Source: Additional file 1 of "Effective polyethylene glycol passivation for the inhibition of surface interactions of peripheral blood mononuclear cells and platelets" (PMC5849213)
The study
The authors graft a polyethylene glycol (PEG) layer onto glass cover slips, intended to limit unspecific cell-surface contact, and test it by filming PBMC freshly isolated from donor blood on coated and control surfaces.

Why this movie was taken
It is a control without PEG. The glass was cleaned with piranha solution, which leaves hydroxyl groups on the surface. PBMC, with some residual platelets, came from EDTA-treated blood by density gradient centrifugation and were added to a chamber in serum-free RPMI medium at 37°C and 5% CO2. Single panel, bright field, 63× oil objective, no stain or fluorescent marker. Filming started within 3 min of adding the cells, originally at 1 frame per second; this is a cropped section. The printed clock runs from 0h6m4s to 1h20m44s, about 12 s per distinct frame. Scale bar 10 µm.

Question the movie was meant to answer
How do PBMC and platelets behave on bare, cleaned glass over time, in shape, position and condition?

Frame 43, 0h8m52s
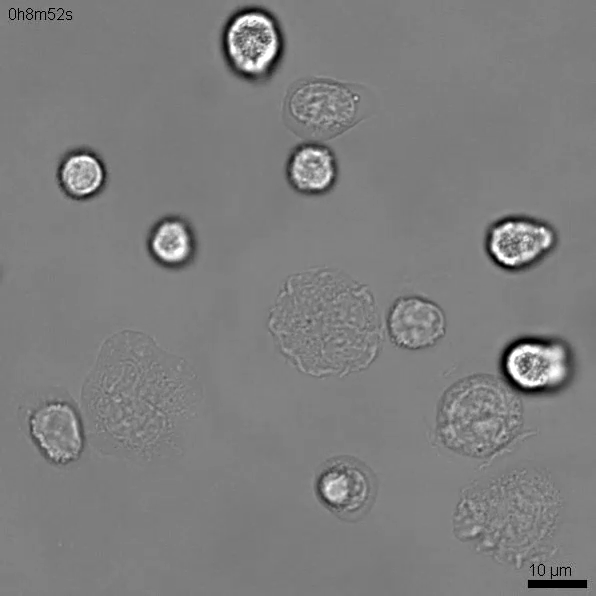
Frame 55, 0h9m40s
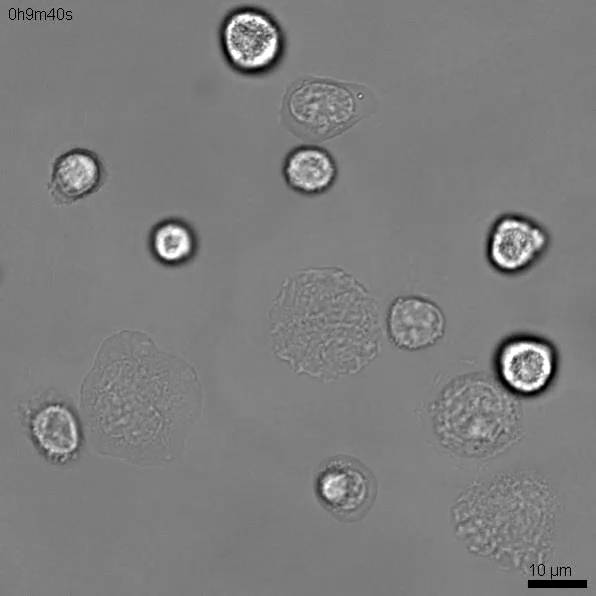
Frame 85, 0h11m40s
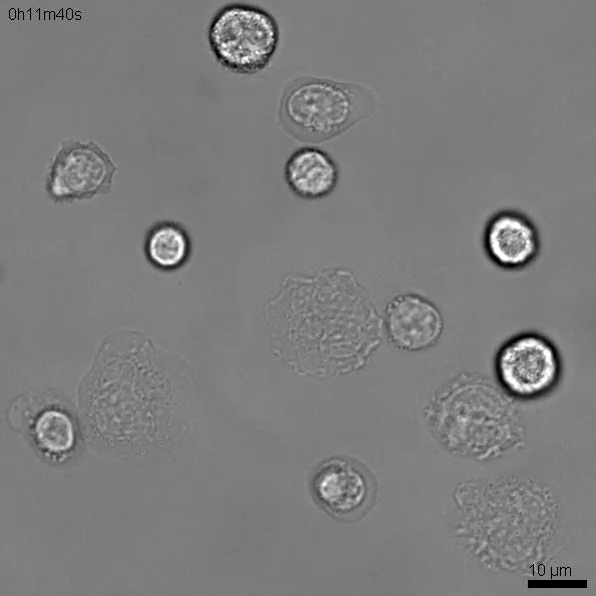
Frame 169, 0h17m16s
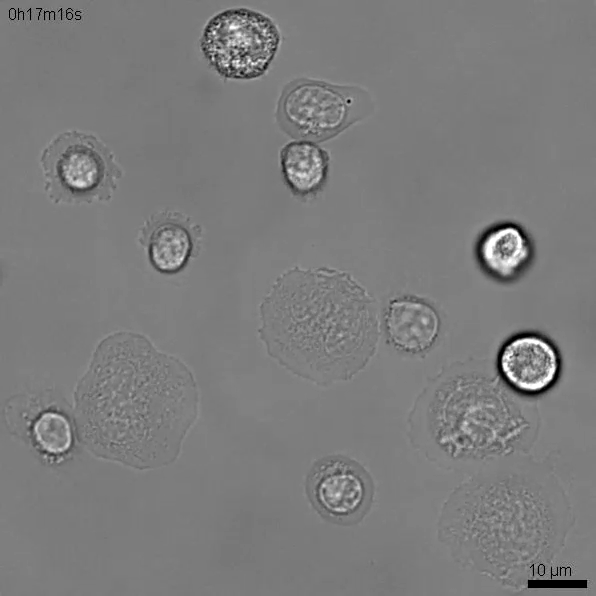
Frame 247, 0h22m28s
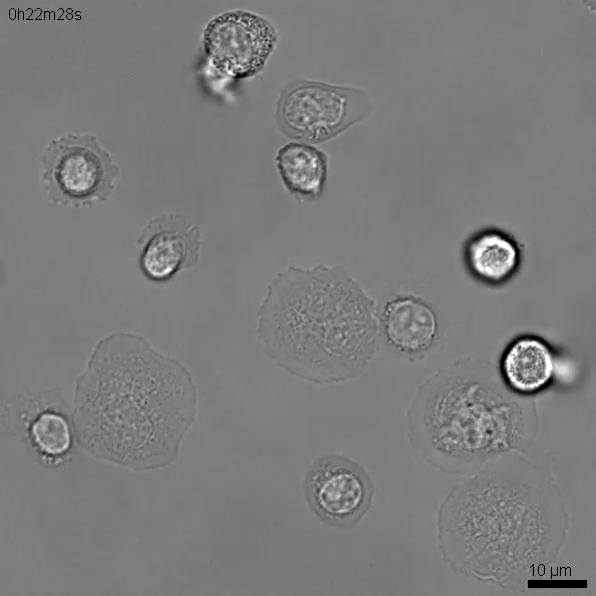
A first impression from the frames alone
Same stereotyped collapse in two cells almost 50 min apart: condensation, granule collar, smooth pocket, stillness. Seen: in both cells the nucleus-filled body shrinks by more than a third (notes' measurements), turns brighter-rimmed and keeps a collar of dark granules. A smooth, structureless membrane pocket then swells out, and the interior stops changing. In the second cell the pockets join into a ring that lasts to the end. Established: pyknosis with ballooning is described for necrosis in other serum-starved cells. Inference: this is one death programme with a very variable delay after contact, and condensation comes before ballooning. Simple lysis on contact would not predict that order or the delay.

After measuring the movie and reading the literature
Two blood cells collapse alike on bare glass
In one film of blood cells on bare cleaned glass, 2 of 14 cells abruptly shrink to a bright, still core over about two minutes, 47 minutes apart, and each swells out a smooth blister, which is probably the final step of the cell death the authors already mention.

The cause of these events and the state of the membrane cannot be tested here: no dye was used and no second bare-glass movie exists. What can be seen is an abrupt collapse in 2 of 14 cells of one field. The leftmost cell lands, flattens and contracts, its bright-rimmed body falling from 54.5 to 32.3 µm² between frames 43 and 85. The small cell beside the central disc shrinks slowly for 47 minutes, to 41.4 µm², then drops to 21.8 between frames 748 and 790. Fitted midpoints are 47 minutes apart and the steps take about two minutes each. A cruder outline gives a smaller loss. On neighbouring cells the same outline also produces large drops in 5 of 7, but those traces rebound 1.7-fold or more; the two focal cells do not.

A smooth pocket then swells from each. In the second cell it appears about 50-57 s after the midpoint, at constant focus, and becomes a ring that lasts to the end. In the left cell the timing is not secure: the largest focus jump in the movie falls at frames 73-75, just when the pocket is first seen. The pocket does grow for two minutes afterwards, and most of the shrinkage precedes the jump, but 'condensation before ballooning' is cleanly timed in only 1 of 2 cells. This pocket also fades.

The histories differ in other ways. Granules surround the second cell some 40 minutes before it condenses, but appear just before and during contraction in the first. The first cell goes still as it collapses; the second was already nearly still for at least ten minutes, so its collapse may be the last mechanical failure of an inert cell. A third cell rounds up, stays active about 20 minutes, then gains a grey pocket without a collar.

I infer a necrotic-type end for these two cells, at about 75%. A single regulated death programme is not shown: two cells that differ in the order of granules and stillness cannot establish it, and the second cell was in view at frame 1, so its delay after contact is unmeasured. None of four coated-surface movies showed such a cell in sampled frames, a weak negative because those cells drift or are overexposed.

The source legend already says spreading on this glass partly leads to cell death; Figure 6D shows this field and Figure 7D only displacement. Shrunken nuclei with ballooning are documented in serum-starved oral cells. What remains new is minute-scale timing in two cells: a small addition to a known kind of death.

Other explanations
1) Rounding or partial detachment without death. For: the third cell brightens this way and stays active about 20 min; shrinking contours occur in neighbours too. Against: both focal cells keep position, go static, blister and do not recover. About 12%.
2) Apoptosis with late blistering. For: shrinkage and condensation. Against: no fragmentation or dynamic blebbing; one smooth pocket within minutes. About 10%.
3) One regulated programme with variable delay (first reader; sub-reading of death). For: similar speed. Against: granules and stillness fall at different stages in 2 of 2 cells compared; n = 2; both were in view at frame 1, so the second cell's contact time is unknown. Passive membrane failure could look equally stereotyped. About 15%.
4) Focus artefact. The refocus at 73-75 does affect when the left pocket becomes visible. It does not explain the left shrinkage, mostly done before it, the pocket growth after it, or the second cell. For the whole event under 3%.
5) Light, cold storage or isolation damage rather than glass. Cells were kept at 4-10°C up to 3 h. Cause untested; cannot be excluded, about 25% as contributor.

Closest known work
Nearest: PMC3660451 (opened by passages): serum-starved oral cells given areca nut extract show nuclear shrinkage and ballooning, with propidium iodide entry and ROS dependence. Same: condensation plus ballooning without serum. Differs: chemical trigger, epithelial cells, hours. Left as new: minute-scale per-cell timing in 2 untreated blood mononuclear cells on glass.
PMC5849213 (source, opened): same movie; death stated, no sequence.
PMC4480731 (opened by passages): 'bubbling death' after UV and cold shock, one bubble per cell beside a condensed nucleus before dye uptake. Differs: trigger, temperature, nuclear gas; here the second cell's pockets form on two sides and become a ring.
PMC4284736 (opened by passages): photodynamic necrosis with pyknosis in HeLa; no balloon sequence in the passages read.
PMC12384366 (abstract only, a check, not opened): ethanol necrosis with rupture and leakage; no matching sequence in the abstract.

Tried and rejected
Off-target first crops redone; some neighbour crops in checks miss their cells and were not used. Threshold mask merges collar and rim; replaced by rim contour. Contours of the earliest frames are unreliable. The claim that the left pocket began 80 s after the midpoint was withdrawn after a refocus was found at frames 73-75. The same contour on neighbours is unreliable. Fixed-window pocket intensity gave no clear step in the second cell. The stillness scan is confounded by drift and overexposure. Searches for this sequence in lymphocytes or monocytes on glass found nothing closer; limited to open-access titles and abstracts.

